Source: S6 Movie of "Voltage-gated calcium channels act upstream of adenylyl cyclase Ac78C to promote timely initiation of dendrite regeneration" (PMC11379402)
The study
The authors cut axons or dendrites of sensory neurons in living, unanaesthetised Drosophila larvae with a pulsed UV laser, and use fluorescent sensors and cell type-specific RNAi to study calcium and cAMP signalling after injury and dendrite regrowth.

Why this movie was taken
It is the knockdown case in a set of cAMP recordings after injury. It shows the cell body of one class IV (ddaC) neuron expressing the cAMP sensor Flamindo2 (shown in grey; dimmer when cAMP rises) and RNAi hairpins against the adenylyl cyclase Ac78C. A dendrite was cut. Bleaching by the cutting laser and by imaging can also dim the signal. Single panel, confocal, about 0.55 frames per second for about 5 min; printed clock 0 to 300 sec; scale bar 5 µm. Post-injury imaging began 3–6 s after the cut; whether the 0 sec frame is the pre-injury image is not stated. Up to 6 out-of-focus frames may have been removed.

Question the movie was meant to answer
How does Flamindo2 fluorescence in the cell body behave over time after dendrite injury when Ac78C is knocked down?

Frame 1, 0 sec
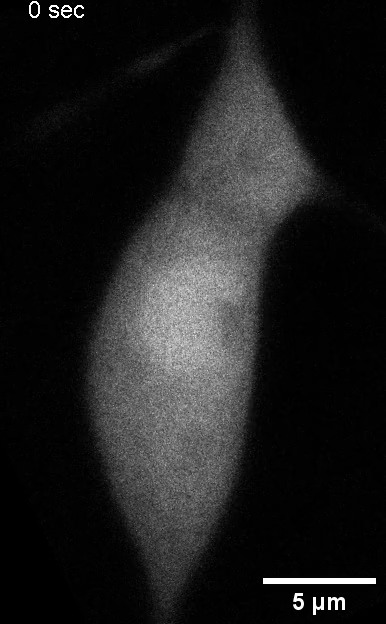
This ddaC cell is a class IV nociceptor, a neuron whose branched dendrites cover the larval body wall and whose single axon carries signals to the central nervous system. Adenylyl cyclases make cAMP from ATP, phosphodiesterases remove it, and cAMP acts largely through PKA, which can influence excitability, transcription and growth. A cut dendrite must somehow inform the distant cell body, and a cAMP rise there is one candidate signal. Flamindo2 dims when it binds cAMP, so a rise should darken the soma. With Ac78C knocked down, the experiment asks whether that dimming still occurs; residual enzyme, other cyclases or bleaching could also produce it.

At this first time point the soma is intact and smooth-edged, tapering into processes at both ends, with a fainter branch leaving its shoulder; neither the axon nor the cut site can be identified. Flamindo2 fills the cytoplasm and is strongest in a rounded central region, probably the nucleus, with a darker patch at its side that may be the nucleolus. That pattern could reflect sensor distribution or cell thickness as well as local cAMP. The readily visible sensor leaves room to detect dimming, but one frame gives no absolute cAMP level, and this may already be seconds after injury.

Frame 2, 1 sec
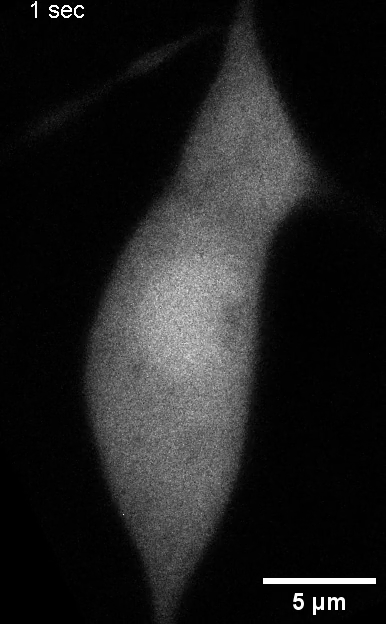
The soma shows no cAMP response over this step; a cAMP rise would dim Flamindo2, yet the cytoplasm brightens by about 5% and both tapering ends by more, with no dark front spreading in from either process. The central, probably nuclear, region holds its level while the presumed nucleolus beside it becomes less distinct. The thin neurite beside the cell also becomes clearer, and the branch at the shoulder starts to blur. Brightening at the cell margins and not at the centre fits a shift of the living larva through the focal plane better than a fall in cAMP, which should brighten every compartment.

The soma keeps its smooth outline, with no swelling or blebbing to suggest that its membrane has failed. One step is too short to credit the Ac78C knockdown with blocking anything, since cyclase activation and cAMP build-up commonly take seconds to tens of seconds in other cells. If these frames span the cut, they also argue against strong bleaching of the soma by the cutting laser.

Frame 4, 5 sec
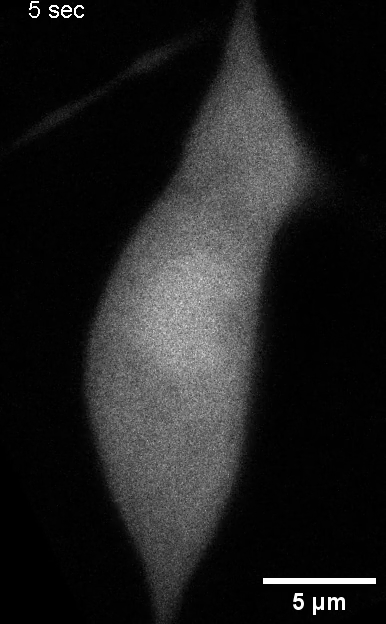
The soma still shows no clear cAMP rise: by 5 sec Flamindo2 holds close to its earlier level through the cytoplasm, and neither tapering end darkens ahead of the rest. Only the probable nucleus looks duller, by about 5%, and its contrast with the cytoplasm falls as the presumed nucleolus becomes hard to see. cAMP is small enough to diffuse through nuclear pores, so a rise large enough to dim the nucleus would probably dim the cytoplasm too. The thin neurite beside the cell sharpens while the shoulder branch blurs, so the optical section is probably still sliding to a different depth in the living larva, although a small nuclear change cannot be excluded.

In this study's recordings without the stated knockdown, the same sensor has already dimmed throughout the soma by 5 sec, by about 16% after a dendrite cut and by a quarter to a third after an axon cut. If the clocks start at comparable moments, the flat start here fits reduced cyclase activity better than a response at normal speed, though a slowed response could still follow.

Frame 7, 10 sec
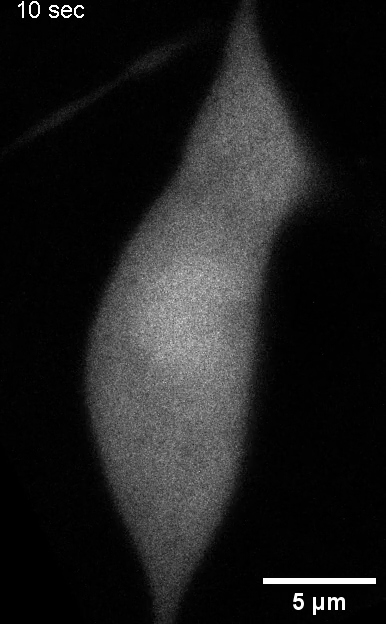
The soma shows at most a slight, even loss of Flamindo2 signal by 10 sec, without the strong dimming expected from a large cAMP rise. Cytoplasm and probable nucleus fade by a similar small amount, so the nucleus stays the brighter compartment, and neither tapering end darkens first. cAMP made near the cut and spreading inward might have dimmed one end ahead of the other, but synthesis throughout the soma, or rapid diffusion, could leave no such gradient.

The thin neurite beside the cell also looks a little fainter. That fits gradual bleaching, though a small cell-wide cAMP rise or a continued focus shift could look the same. The soma keeps its outline, so swelling is not visibly diluting the sensor. The muted response remains compatible with Ac78C knockdown limiting cAMP production, but a slower rise could still follow.

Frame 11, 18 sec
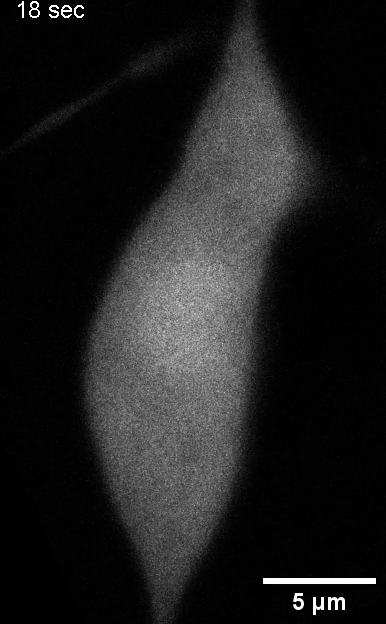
The soma's Flamindo2 signal keeps slipping at 18 sec, by a further 2–5% since 10 sec in both the cytoplasm and the probable nucleus. The nucleus loses slightly more but stays the brighter compartment. The decline is smooth and shared across the soma, with no step and no travelling dark front, and the thin neurite beside the cell does not dim with it.

A small cAMP rise could produce such a shared fade. So could bleaching, or a continued slide of the focal plane, which the steady neurite and the greater loss at the centre of the cell both allow. The soma is only about 25 µm long, and freely diffusing cAMP would probably spread across much of it within seconds to tens of seconds. A strong source at one end should therefore be starting to show, unless phosphodiesterases or binding to PKA hold cAMP near where it is made. The shallow slope fits low synthesis with Ac78C reduced, in which breakdown nearly keeps pace, but a weak or delayed response is not excluded.

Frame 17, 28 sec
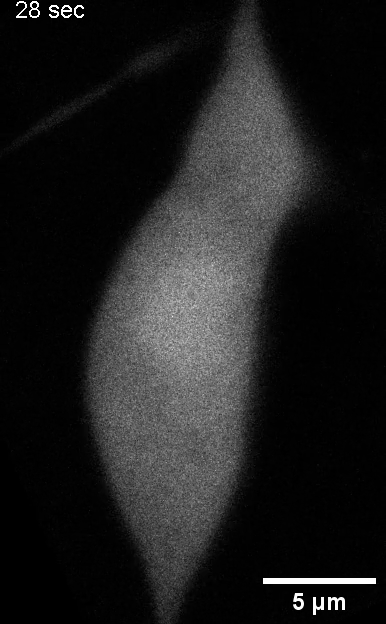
The soma's slow Flamindo2 fade levels off by 28 sec: the cytoplasm and the probable nucleus lose only 1–2% more, with no step and no dark front from either tapering end. Since the first frame the nucleus is about 14% dimmer and the cytoplasm on average about 2%. The thin neurite beside the cell holds its signal. A small cAMP rise would be expected to dim cytoplasm at least as much as nucleus, so a focus change probably explains much of the nuclear loss.

In this study's recordings without the stated knockdown, the soma is by now about 44% dimmer after a dendrite cut and 54–62% dimmer after an axon cut, with the cytoplasm dimming at least as much as the nucleus. The response here is far smaller, as expected if Ac78C makes most of the injury cAMP, though single cells cannot prove it. Other ddaC neurons in this study show a several-fold jump in the calcium sensor GCaMP6f within seconds of injury. Ac78C's likely mammalian relative, AC8, is stimulated by calcium-bound calmodulin [PMC10933263], so losing Ac78C could uncouple that calcium from cAMP synthesis. Calcium is not reported in this cell, so that link is a guess. A slower rise remains possible.

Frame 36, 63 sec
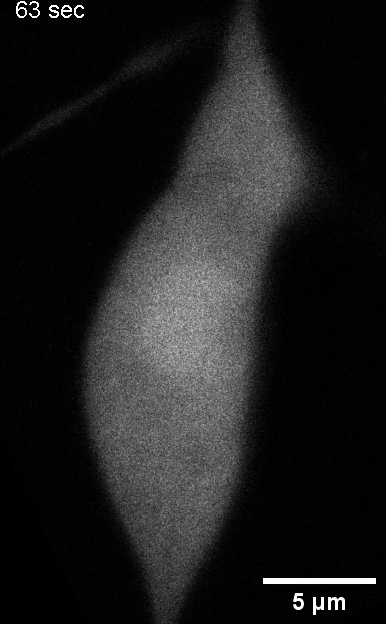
The soma passes the first minute without a clear cAMP rise. Flamindo2 stays close to its level at 28 sec, with only a slight, gradual loss in the cytoplasm and no sudden drop or spreading dark front. The probable nucleus holds its signal and stands out a little more clearly from the cytoplasm. A cAMP rise confined to the cytoplasm could do this, but cAMP should pass readily through nuclear pores. Because the neurite beside the cell also looks slightly crisper, a small focus change is the likelier cause, with slow bleaching contributing to the fading.

A large, fast burst of synthesis that outruns the phosphodiesterases now looks unlikely in this cell. That fits Ac78C knockdown leaving little injury-activated cyclase. However, Flamindo2 responds mainly to micromolar cAMP, so a smaller rise, or one held close to the membrane around PKA, could go unseen. A response that builds over minutes is also still possible.

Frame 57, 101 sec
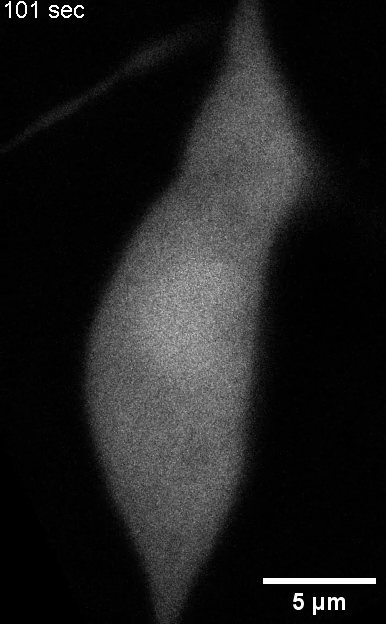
The soma still shows no clear cAMP rise at 101 sec. Flamindo2 has stopped falling and stays near its 63 sec level in the probable nucleus, while the cytoplasm around and beyond it is about 2% brighter. In many cells PKA activates phosphodiesterases, which turns a burst of cAMP into a brief pulse, but no distinct pulse is visible here. The earlier shallow loss, now easing, could be a very small one.

Bleaching alone cannot brighten the sensor. Clearance of a little cAMP could, but so could a slow focus drift, and the neurite beside the cell is also slightly brighter and the tapering ends look a little broader. Such drift could offset a few per cent of dimming, although it would have to be large and well matched to hide a major cAMP rise.

The near-plateau therefore fits too little cyclase activity to outpace breakdown. Ac78C knockdown may also have lowered resting cAMP, so that a modest rise would stay below Flamindo2's range; this movie cannot separate that from no rise at all.

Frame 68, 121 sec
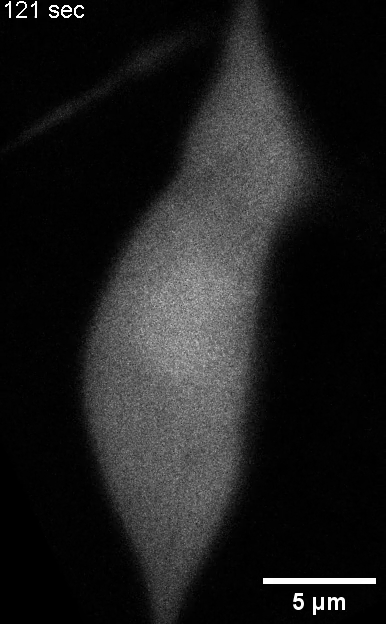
The soma's cAMP still shows no clear rise two minutes into the recording. Flamindo2 drifts down slightly at most between 101 and 121 sec, with no abrupt step, and both tapering ends behave like the rest of the cytoplasm. The probable nucleus looks a little duller and its border shifts slightly, but the neurite beside the cell blurs at the same time, so a small focus change explains this better than cAMP building up in the nucleus.

The continuing plateau makes a response merely delayed by tens of seconds less likely, though not one that builds over minutes. How the soma learns of a lost dendrite matters because, in other work on these neurons, dendrite regrowth did not need DLK, the kinase that drives axon regeneration. Early cAMP could be part of a separate route, and Ac78C knockdown would then weaken it, but a flat sensor trace cannot show whether this neuron will regrow its dendrite.

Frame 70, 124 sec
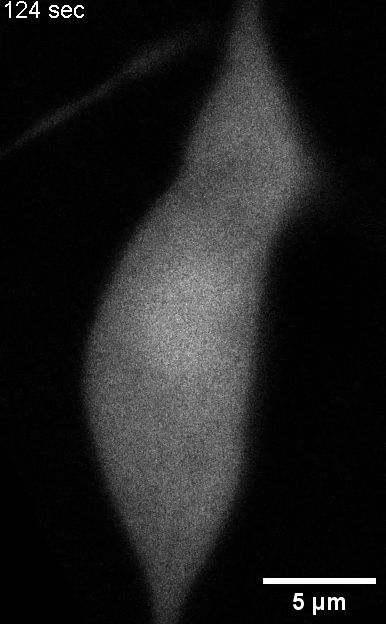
The soma's small dimming at 121 sec does not last: by 124 sec Flamindo2 has regained about 3% in the probable nucleus and 1–2% in the cytoplasm. The thin neurite beside the cell sharpens again at the same time, and the upper part of the soma shifts sideways by a fraction of a micrometre. Body-wall movement in the unanaesthetised larva, carrying the cell briefly out of focus and back, explains this better than a cAMP pulse, which would have to be made and cleared within a few seconds.

So short an interval adds little to the two-minute trace, but it shows the size of movement flicker, a few per cent, against which any later dimming must be judged. cAMP synthesis and breakdown are probably still close to balance. That remains compatible with reduced Ac78C activity, though not proof of it.

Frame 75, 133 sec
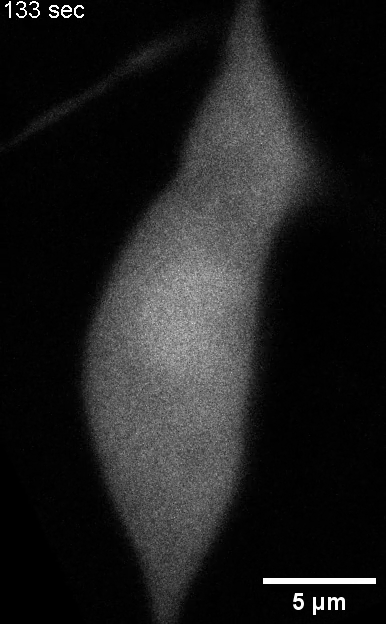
The soma's cAMP again shows no rise between 124 and 133 sec. If anything, Flamindo2 brightens by 1–2% through the cytoplasm and the probable nucleus, and the small changes at the nuclear border come and go while the thin neurite beside the cell shifts slightly. Movement of the living larva through the focal plane probably accounts for much of this. A little cAMP being cleared would also brighten the whole soma together, so a small fall cannot be excluded.

With a sample about every 1.8 seconds, a large cAMP pulse lasting several seconds should have appeared as a dip and recovery shared by the whole soma, and none does. Smaller pulses, or pulses held in pools near the membrane, could still be missed. The sensor is evidently being lost too slowly for bleaching to show over nine seconds. The signal remains compatible with weak cyclase activity after Ac78C knockdown.

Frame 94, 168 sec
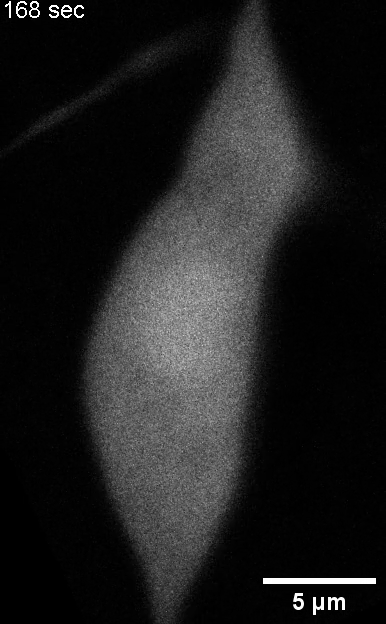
The soma's cAMP still shows no clear rise by 168 sec. Flamindo2 stays near its 133 sec level in the cytoplasm and both tapering ends, with no large shared dip and recovery in between. The probable nucleus is at most slightly duller and blends more into the cytoplasm, but its border has wavered throughout, while the outline of the soma and the neurite beside it shift slightly, so tissue movement remains the likelier cause.

The plateau now weakens the idea of a response building over two to three minutes. Even a modest excess of synthesis over breakdown, if sustained that long, could accumulate into a visible dimming, unless phosphodiesterases soon restored balance at a level below Flamindo2's range. The remaining cyclases, and any Ac78C that escaped knockdown, are therefore probably not driving a large, sustained rise in the soma. By contrast, a neuron of this study recorded after an axon cut, without the stated knockdown, is still more than half dimmed at this time, so the sensor can report a rise that lasts this long.

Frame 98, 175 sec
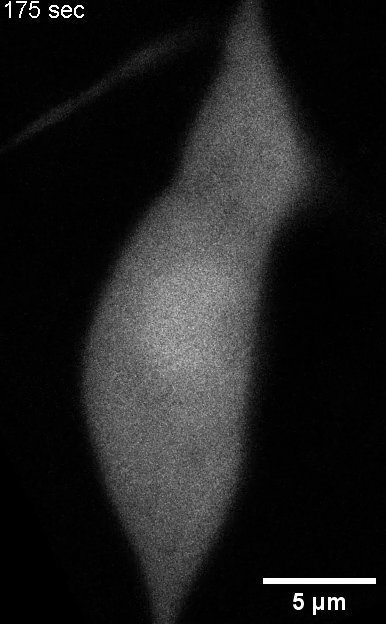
The soma's cAMP shows no visible rise between 168 and 175 sec. Flamindo2 keeps nearly the same level in the cytoplasm and both tapering ends, and the probable nucleus regains the 2% or so that it had just lost, so that dimming was flicker. The nuclear border sharpens and softens while the soma shifts by a fraction of a micrometre, so movement of the living larva explains these changes better than cAMP entering and leaving the nucleus.

Seven seconds adds little to the plateau, but the recording is now long enough to consider slower messengers. In other neurons, motor-driven cargo moves at roughly 1 µm per second, so a carried signal from a cut within about 100 µm could have reached the soma. The cut's distance is not shown, so this is only a guess. If such a signal has arrived, it is not driving enough cAMP synthesis for Flamindo2 to detect, as reduced Ac78C would predict.

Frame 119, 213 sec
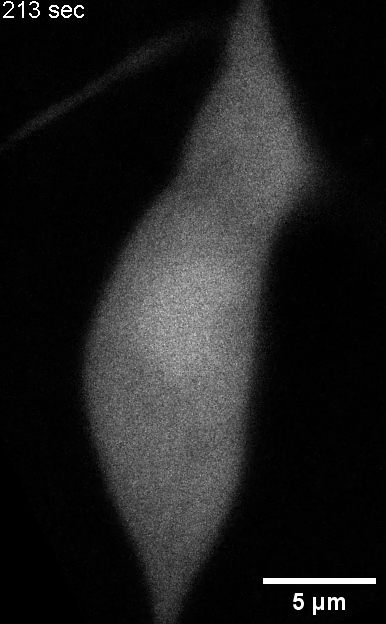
The soma's cAMP still shows no visible rise by 213 sec. Flamindo2 stays close to its 175 sec level in the cytoplasm and both tapering ends, and no dip shared across the cell appears along the way. The probable nucleus stands out slightly more clearly, but its border wavers as before while the soma shifts a little, so the focal plane is the likelier cause.

The duration matters for gene control. In other cells, the catalytic subunit of PKA takes minutes to enter the nucleus and phosphorylate CREB, so this route generally favours sustained cAMP over a brief pulse. This soma shows no sustained rise large enough for Flamindo2 to report, which fits limited synthesis after Ac78C knockdown. PKA can respond to less cAMP than Flamindo2 readily detects, however, so the plateau does not show that PKA is idle. Nor has the movie shown that the sensor in this cell can dim, which a cyclase activator such as forskolin could test.

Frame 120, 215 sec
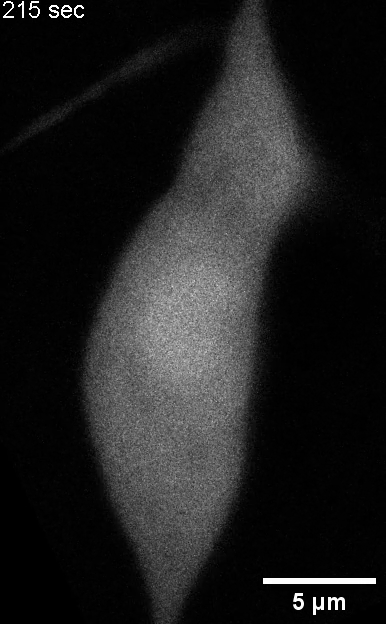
The soma's cAMP did not visibly change over this single sampling step. Flamindo2 keeps about the same level in the cytoplasm and both tapering ends, and the probable nucleus is at most slightly duller, with a softer border. The neurite beside the cell fades and bends a little at the same moment, and the soma's edge shifts by a fraction of a micrometre, so movement of the living larva again explains this better than cAMP entering the nucleus.

Two seconds is short even for a strongly activated cyclase to fill a soma of this size, so this step neither strengthens nor weakens the case that Ac78C knockdown limits synthesis. It does show that the cell has not begun an abrupt late rise. Synthesis and breakdown probably remain near balance, at a cAMP level that Flamindo2 cannot distinguish from the starting one.

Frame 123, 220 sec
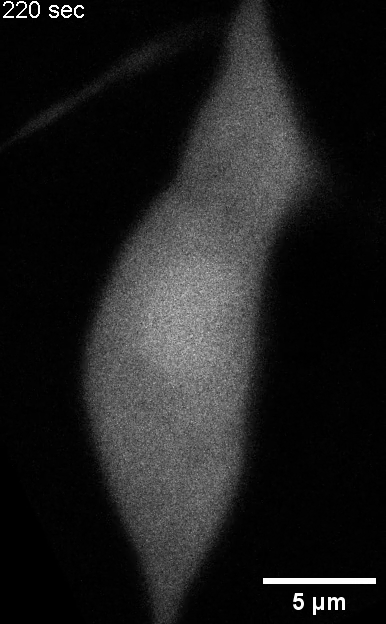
The soma's cAMP shows no clear rise or fall between 215 and 220 sec. Flamindo2 is 1–2% lower in the cytoplasm, no more than the movement flicker seen before, and the probable nucleus remains brighter, with only a slightly clearer lower border. The neurite beside the cell is if anything slightly brighter while the soma is slightly duller, so a small focus change is more likely than a cAMP change in either cell region.

The lack of a clear brightening over these few seconds is also informative: cAMP is not falling quickly, as it might if phosphodiesterases were clearing a large earlier rise. In many cells cAMP turns over within seconds to tens of seconds, so a steady level usually means that synthesis and breakdown match. With Ac78C reduced, that balance may sit below Flamindo2's useful range, where the sensor is already near its brightest and could not report a further fall.

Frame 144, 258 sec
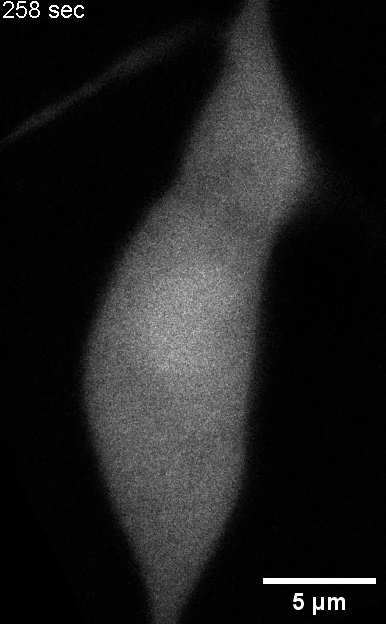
The soma's cAMP shows no visible rise between 220 and 258 sec. Flamindo2 does not fade over these 38 seconds and ends about 1–2% brighter in the cytoplasm, with the probable nucleus near its earlier level and still the brighter compartment. Near 251 sec the nucleus and cytoplasm dim together by 2–3% for a single sample and recover within the next few. The nuclear border wavers throughout, as expected if the living larva moves a little through the focal plane, so this is movement flicker and not a cAMP pulse.

More than four minutes on, no other cyclase has visibly taken over. Drosophila also has Rutabaga, a cyclase stimulated by calcium and calmodulin [PMC3367976], so either this neuron has too little of it or the injury does not engage it strongly; both are guesses. A flat trace could also hide a rise completed before the first frame if that frame was taken after the cut, but phosphodiesterases would have to leave it standing for minutes. Low synthesis after Ac78C knockdown is the simpler reading.

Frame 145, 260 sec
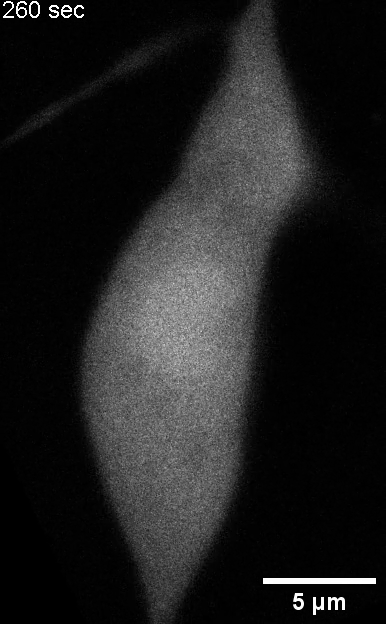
The soma's cAMP did not visibly change over this single sampling step. Flamindo2 keeps the same level in the cytoplasm and both tapering ends, and the probable nucleus remains the brighter compartment, with only its border redrawn slightly. The two ends of the soma shift in opposite directions by a fraction of a micrometre while its width holds, so the cell has tilted slightly rather than swollen or shrunk. Body-wall movement in the unanaesthetised larva probably causes this, and it could also account for the slight fading of the neurite beside the cell.

The unchanged width means that neither dilution nor concentration of the sensor is likely to be masking a cAMP change here. Two seconds add little to the plateau, which still fits low synthesis after Ac78C knockdown without showing that the knockdown is the cause.

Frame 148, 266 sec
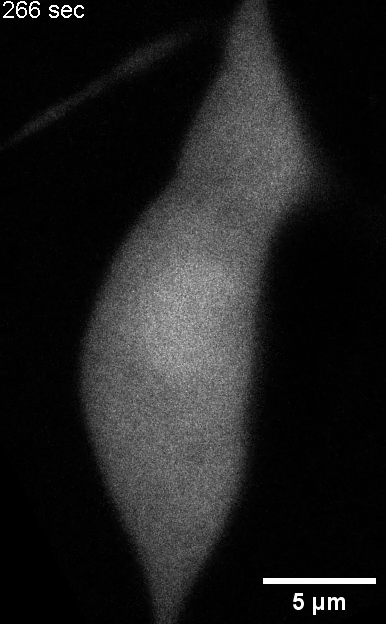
The soma's cAMP shows no visible rise between 260 and 266 sec. Flamindo2 keeps its level in the cytoplasm and both tapering ends, and the probable nucleus remains brighter, with no dip at the samples in between. The two ends of the soma now shift back the way they came by a fraction of a micrometre, undoing the small tilt seen just before, so the larva's body wall is probably rocking the cell and making its edges waver.

A faint darker patch in the cytoplasm beyond the nucleus stays in about the same place. A local pool of cAMP could darken it, but free cAMP would probably spread across a patch this small in well under a second. An organelle that excludes the sensor is therefore the likelier cause, though this is a guess. The plateau continues, still compatible with low synthesis after Ac78C knockdown, and six seconds add little to that case.

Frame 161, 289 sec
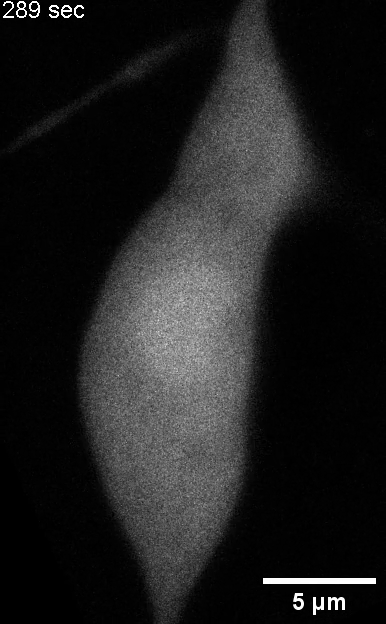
The soma's cAMP still shows no visible rise between 266 and 289 sec. Flamindo2 holds in the probable nucleus and the cytoplasm beyond it and fades by 2–3% at most near the shoulder branch, with no dip shared across the cell beyond the usual flicker. The nuclear border wavers while the soma's edge and the neighbouring neurite shift by a fraction of a micrometre, so the living larva is probably still moving slightly, and a focus change explains the local loss better than cAMP confined there. The faint darker patch in the cytoplasm beyond the nucleus persists, which supports an organelle that excludes the sensor over a passing pool of cAMP.

Nearly five minutes on, the neuron has shown neither a large fast pulse nor a large slow build-up, as expected if Ac78C knockdown leaves too little cyclase activity to outrun the phosphodiesterases. An uncut knockdown neuron imaged the same way would measure bleaching and focus drift. Several cut neurons carrying a control hairpin would show whether losing Ac78C itself explains the weak response.

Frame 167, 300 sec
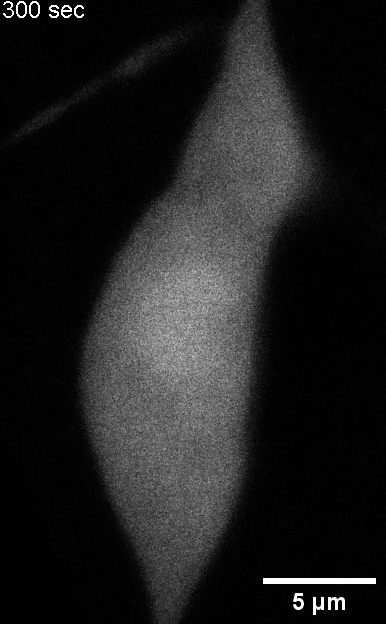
The soma ends the five-minute recording without a visible cAMP rise: between 289 and 300 sec Flamindo2 falls by no more than about 2% in the probable nucleus and the cytoplasm, within the movement flicker seen throughout. The darker cytoplasmic patch is harder to make out from one sample to the next and the neighbouring neurite shifts slightly, as expected if the moving larva changes the focal plane a little. A clearing pool of cAMP is a less likely cause.

Over the whole movie, this neuron loses a little sensor signal in the first half minute or so, mostly in the probable nucleus, then stays nearly level and regains a few per cent. Bleaching alone cannot do that; focus drift, a small cleared cAMP rise, or both could. This study's recordings without the stated knockdown dim by about 45% after a dendrite cut and by 60–70% after an axon cut. The simplest reading is that, with Ac78C knocked down, the injury does not drive enough cAMP synthesis in the soma to outrun phosphodiesterases and reach Flamindo2's range. Small or membrane-bound cAMP signals, and responses later than five minutes, remain possible, and one cell per condition does not prove that Ac78C is required.

